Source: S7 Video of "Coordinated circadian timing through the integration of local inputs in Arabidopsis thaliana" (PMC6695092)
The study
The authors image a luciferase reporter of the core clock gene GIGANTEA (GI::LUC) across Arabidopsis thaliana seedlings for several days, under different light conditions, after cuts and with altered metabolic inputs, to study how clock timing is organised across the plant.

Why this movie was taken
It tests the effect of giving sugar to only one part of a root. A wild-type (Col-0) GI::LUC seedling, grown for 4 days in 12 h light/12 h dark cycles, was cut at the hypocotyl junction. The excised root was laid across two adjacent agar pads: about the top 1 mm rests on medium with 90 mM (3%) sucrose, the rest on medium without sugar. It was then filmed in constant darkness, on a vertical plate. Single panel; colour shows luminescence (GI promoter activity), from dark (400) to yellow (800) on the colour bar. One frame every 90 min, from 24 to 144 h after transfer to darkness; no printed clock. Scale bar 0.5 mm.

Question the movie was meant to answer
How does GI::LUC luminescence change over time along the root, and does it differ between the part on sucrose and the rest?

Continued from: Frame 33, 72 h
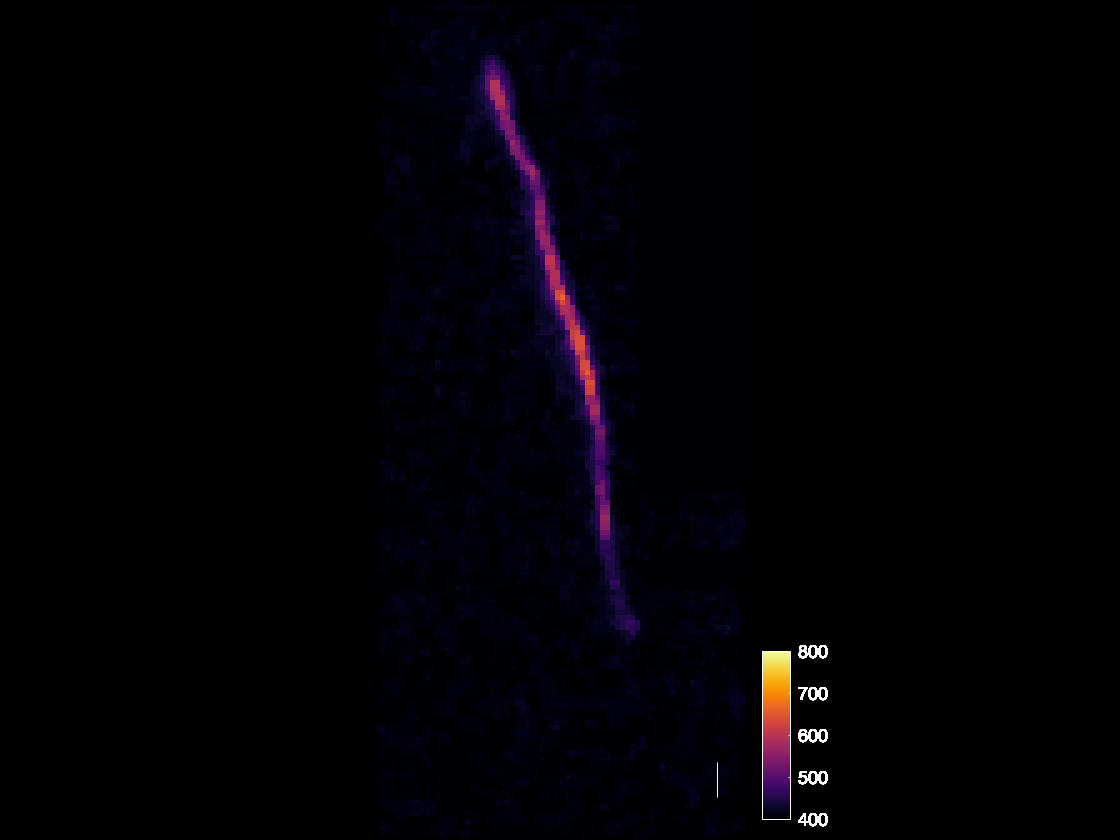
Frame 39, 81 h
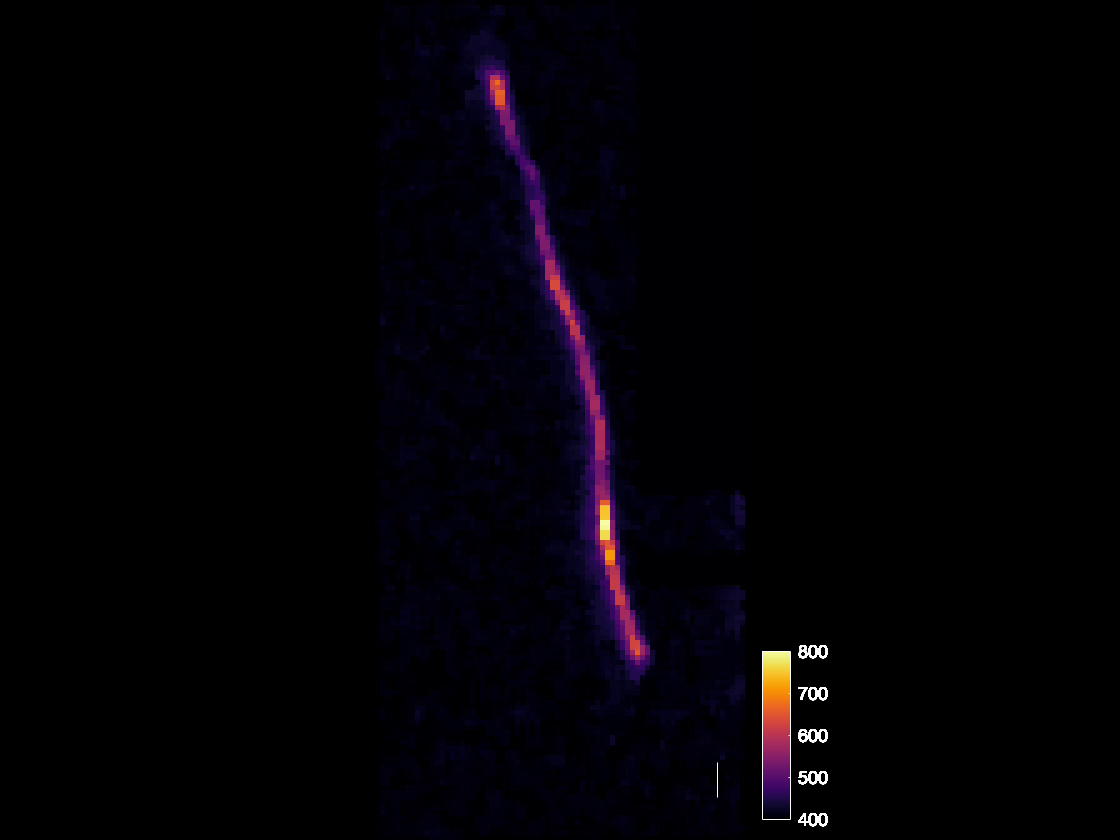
The root's clocks are leaving their second trough and starting a third cycle, again from both ends. Tissue within a millimetre of the tip bottoms out at about 72–73 h and the rest of the lower root by about 76 h, then expression climbs steeply from 78 h. The extreme tip brightens first, unsteadily, from about 74 h, while advancing another 0.4 mm. A patch roughly 2 mm behind it passes 800 by 81 h. This patch stays in place as the tip moves on and was already bright in the previous cycle, so it is a fixed group of cells with high output, perhaps an early lateral root site.

The sugar-fed end also turns upward, from just under 600 at 75–76 h to nearly 700, while unfed cells just rootward wait until 78–79 h and remain near 500. The fed end's lead of two to three hours therefore recurs. Yet the strongest rise is confined to the first 0.4 mm or so, and the end of a companion root given mannitol turns upward at the same hour, keeping a wound effect possible. The fed end's troughs lie about 26–27 h apart, so any shortening is relative to slower unfed tissue.

The mid-root keeps fading until about 77–78 h and only hints at recovery, remaining the later zone.

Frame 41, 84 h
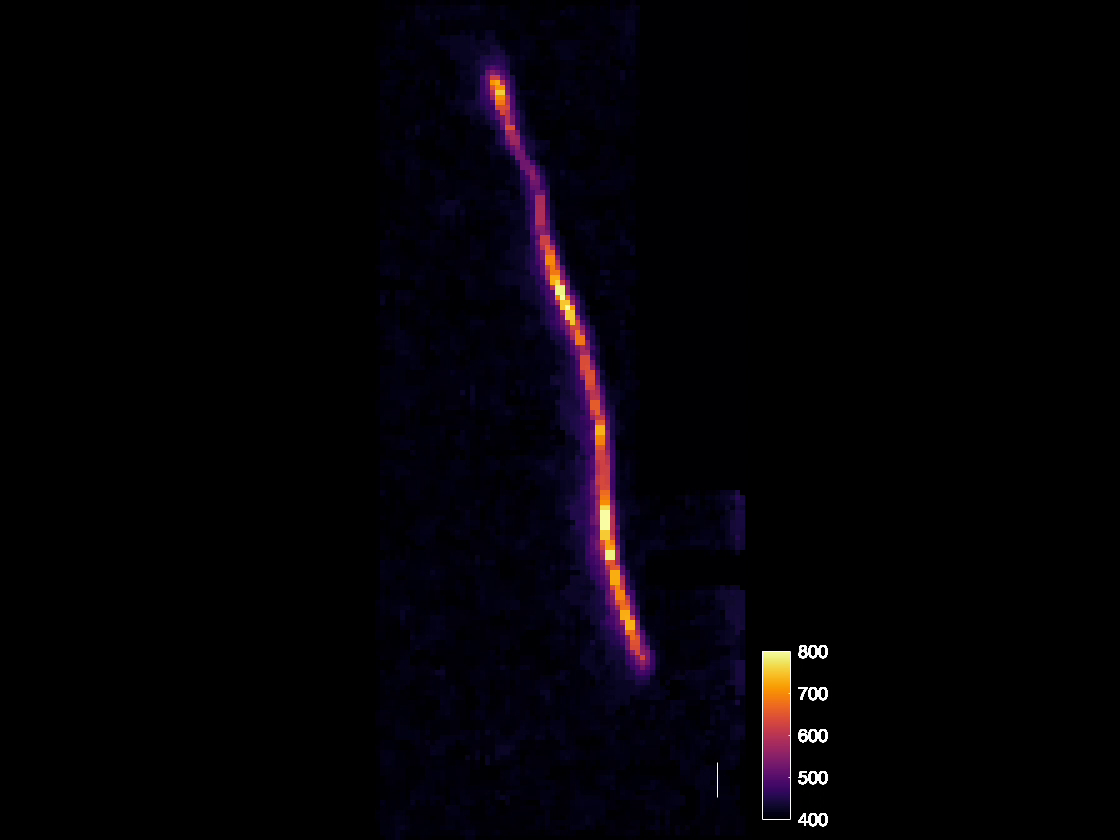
The root's third GI rise has now taken hold in nearly all tissue, and the late mid-root is catching up fast. Mature cells about 3 mm from the cut climb from about 600 to nearly 800 in three hours, most of it after 82 h, as expected when morning repression lifts locally. They brighten in place, with dimmer cells on both sides, and a smaller focus appears about 2 mm rootward. This fits each region rising on its own schedule, with uneven output, better than a simple front arriving from either end, although coupling could still tune the timing.

The sugar-fed end rises from about 650 to 750, and the increase now extends, more weakly, through most of the fed millimetre. That slightly weakens a purely wound-based explanation. Unfed cells just rootward reach only about 520–580, so they are late, weakly expressing, or both.

Young tissue behind the tip strengthens to about 700–740, while the tip advances about 0.2 mm and its extreme end stays dimmer, near 600.

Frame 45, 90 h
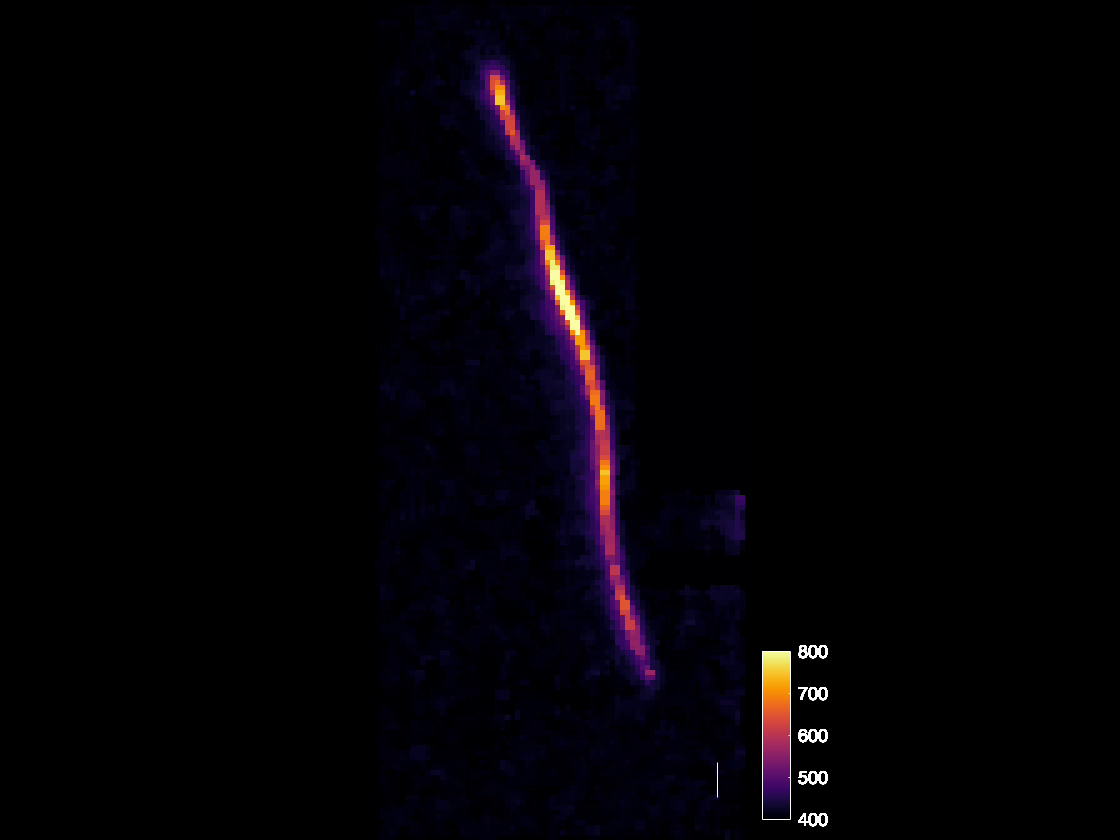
The lower root's clocks have passed their third GI peak and are switching the promoter off again, while the mid-root is still near its maximum. Young tissue behind the tip crests near 85–86 h at about 750, then falls to about 600 by 90 h. The bright fixed patch holds near or above 800 until 87 h, then drops to about 560–620. The brightest remaining lower-root tissue lies roughly 0.5 mm shootward of it, as expected if neighbouring cells enter evening repression in turn. Mature cells farther shootward pass 800 by 86 h and stay saturated.

The sugar-fed end crests around 87–88 h, close to 780, and eases only slightly. It peaks two to three hours after the tip, much as in cycle two, and about 27 h after its own previous crest. Adjacent unfed cells crest at only about 570–580 near 88 h, less than an hour or so later. The third crest therefore shows little sucrose-linked advance in timing. Amplitude differs more clearly: the fed end peaks at least as high as in cycle two, whereas its unfed neighbours, and the end of a companion root given mannitol, have weakened since then. Sugar may be sustaining output there.

The tip advances about 0.2 mm, perhaps slowing.

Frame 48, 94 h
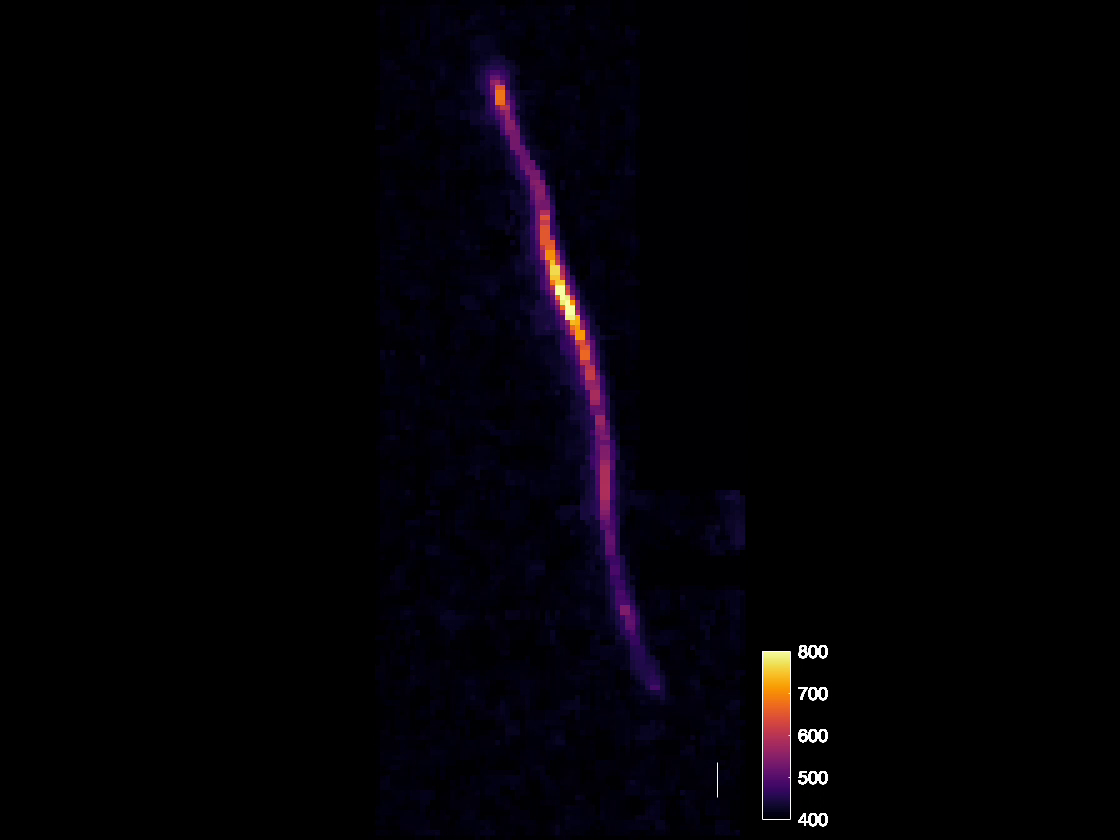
The evening shutdown of *GI* is now working along the root from both ends, leaving the late mid-root as the last strongly expressing tissue. The lower-root segment still bright at 90 h falls steadily from about 720 to 580. Young tissue beyond it sinks towards 500, so the tip-first order holds for a third cycle, probably as each region re-enters evening complex repression.

In the mid-root, the zone above 800 shrinks from both sides to a core roughly 0.4 to 0.6 mm long. Its centre hardly moves, suggesting locally late clocks rather than a travelling patch.

The sugar-fed end is also switching off, with most of that millimetre down to about 550 and one spot near 680. It therefore falls well before the mid-root, keeping its phase lead. Adjacent unfed cells slip only slightly, from 570–580 to about 530–540: they cycle weakly, but nearly in step with the fed end at this stage.

The extreme tip fades with its neighbours but advances another 0.2 mm, so growth continues.

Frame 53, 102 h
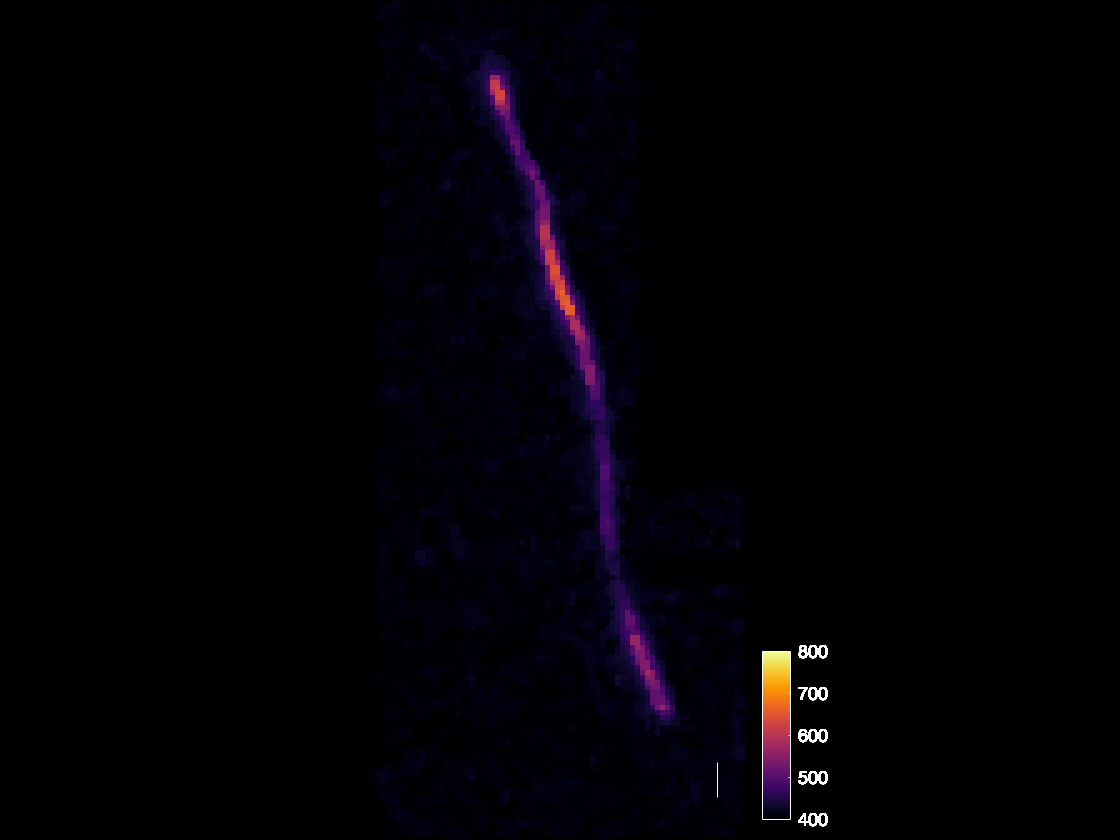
The clocks along this root are now far enough out of step to run in opposite directions, with tip cells starting a fourth GI rise while mid-root cells are still shutting the promoter down. Young tissue near the tip bottoms out around 96–97 h, near 450, then climbs quickly to about 550–590 over its last millimetre or more by 102 h. The tip advances another 0.3 to 0.4 mm, so this tissue, with no sugar beneath it, still supports both growth and a strong rhythm; sugar carried from the fed end could help to pay for the growth.

Its previous trough was at 72–73 h, giving a cycle of roughly 24 h. The mid-root leaves saturation around 99 h, about 29 h after its last exit, and falls to about 650–680. Different local periods could therefore be widening the phase gap, although changing amplitude may bias the mid-root estimate.

Cells between them stay near 450–500. Most of the sugar-fed millimetre sinks to about 500–530; its end spot eases to about 600–640, levelling out from about 100 h without a clear rise yet.

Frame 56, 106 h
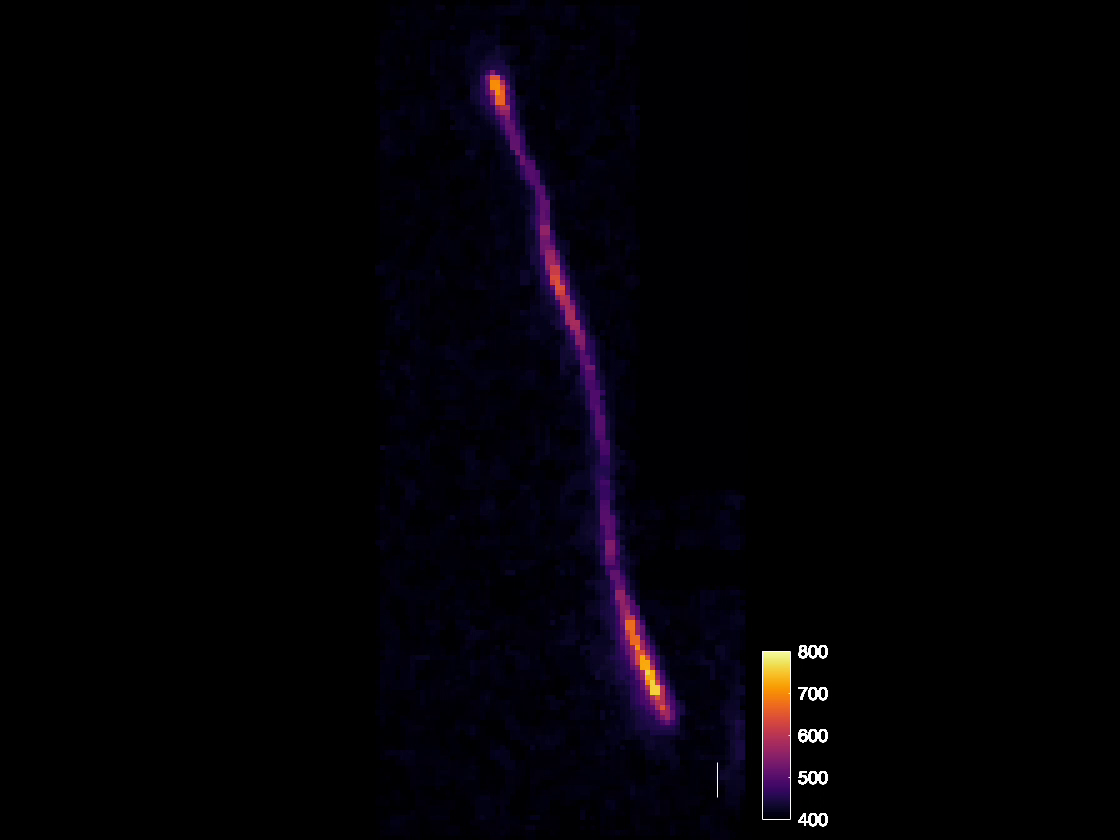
The fourth GI rise is now strong at both ends of the root, while the late mid-root is still shutting the promoter down, so its clocks remain nearly opposite in phase. Young tissue near the tip climbs from about 550–590 to 700–780, most steeply before 105 h, already matching or exceeding its third crest. Weaker activation extends shootward to about 540, probably as slightly later cells leave repression in turn. The tip gains only about 0.1 mm, so slower dilution or denser tissue could add to the signal.

The sugar-fed end rises from about 620 to 700, strongest in its first 0.3–0.4 mm, while the rest of the fed tissue stays near 500–550; a wound contribution therefore remains possible. Its trough, at 100–101 h, comes about 24–25 h after the last and some four hours behind the tip, much as before, so sucrose is not giving the earliest or clearly the fastest cycle. It does come before neighbouring unfed cells turn upward, at 103–105 h, and before the end of a companion root given mannitol does, near 104 h. This is the first trough at which the fed end is clearly ahead of both.

The mid-root eases from about 650–680 to 600–630.

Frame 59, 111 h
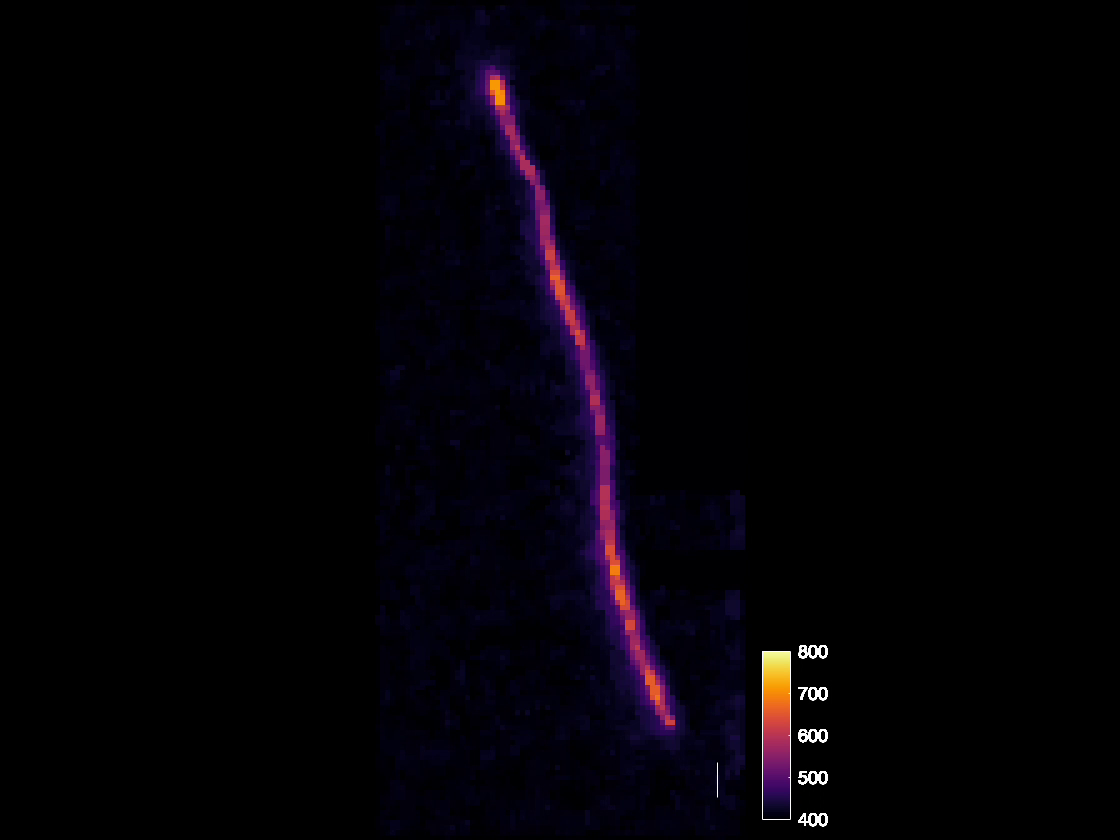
The fourth GI cycle is passing along the lower root as a phase sequence: tip cells have begun evening repression while cells shootward of them are still switching the promoter on. GI::LUC in young tissue falls from 700–780 to about 650–680, while tissue 2–2.5 mm behind the tip rises from about 520–550 to 650–700. The brightest point thus moves shootward by about 1.3 mm in about 5 h, jumping between two zones rather than sliding evenly, while the tip grows less than 0.1 mm, so cell displacement cannot explain it. In other roots, such waves are attributed to period differences plus local coupling (PMC5988422); staggered independent clocks could look similar.

The tip crest, near 107 h, comes about 22 h after the last one, slightly short of the 24 h between its troughs, perhaps because its cell population has changed.

The mid-root bottoms out near 107–108 h and recovers modestly, 28–30 h after its previous trough, supporting a slower local cycle. The sugar-fed end crests near 110 h at about 740–800, two to three hours after the tip, and begins to ease; adjacent tissue on both sides of the boundary is still brightening.

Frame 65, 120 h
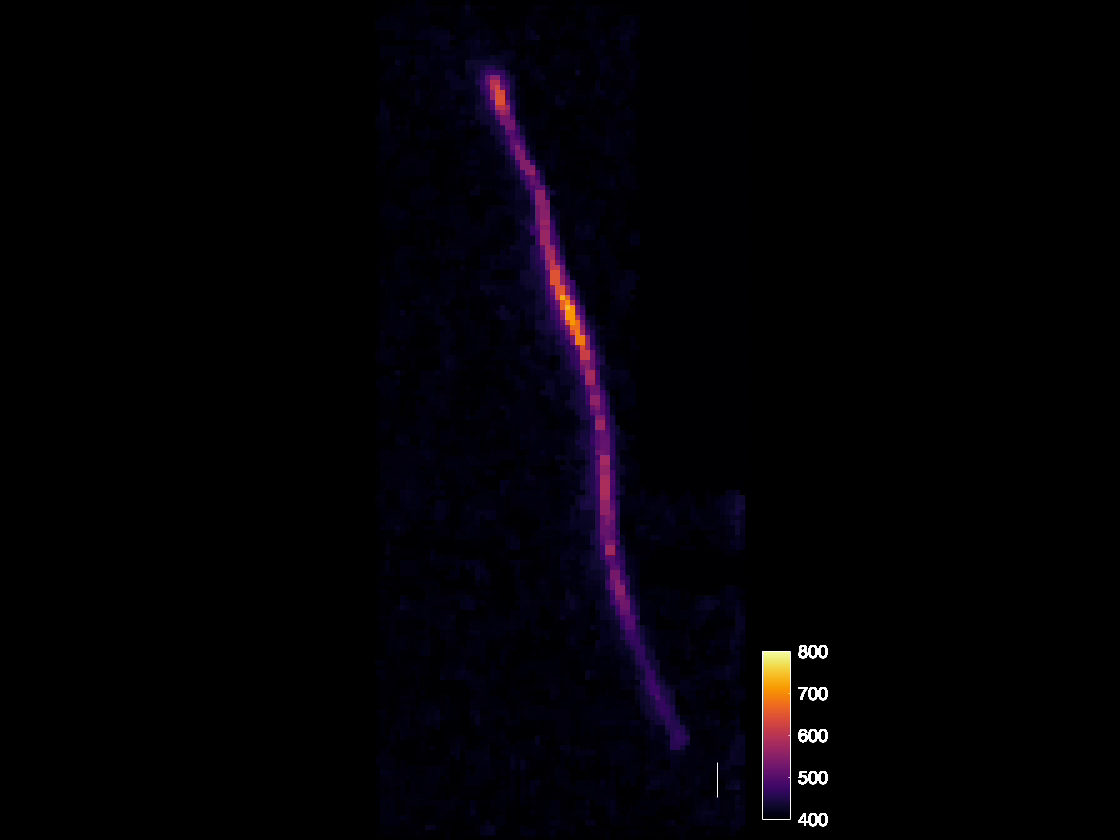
The lower root's clocks are re-entering repression in sequence, and the fourth GI wave reaches the mid-root as the tip approaches its trough. Tip tissue falls from about 650 to 450, probably through evening complex repression. Tissue 1.5–2.5 mm behind it crests near 112–114 h at about 720, then drops to roughly 500–550. The mid-root, about 3.3 mm from the cut, crests last: a small core passes 800 from about 113 to 118 h and eases to about 730. It thus peaks some 8–10 h after the tip. Weak expression between these crests leaves coupling and staggered independent clocks both possible.

The mid-root crest comes only about 25–26 h after the middle of its previous saturated span, weakening the 28–30 h cycle inferred at 111 h.

The sugar-fed end declines to about 640 while the mid-root is still peaking. Its crests since 38–39 h average about 24 h apart, close to the tip's. Adjacent unfed cells crest near 114 h, so the fed lead over them, an hour or less at the two previous crests, is now about four to five hours. A lead that widens in this way suggests a locally shorter cycle under sucrose rather than one early shift; the end of a companion root given mannitol also crests only near 115 h.

The tip advances about 0.3 mm, so it is still growing as its signal fades.

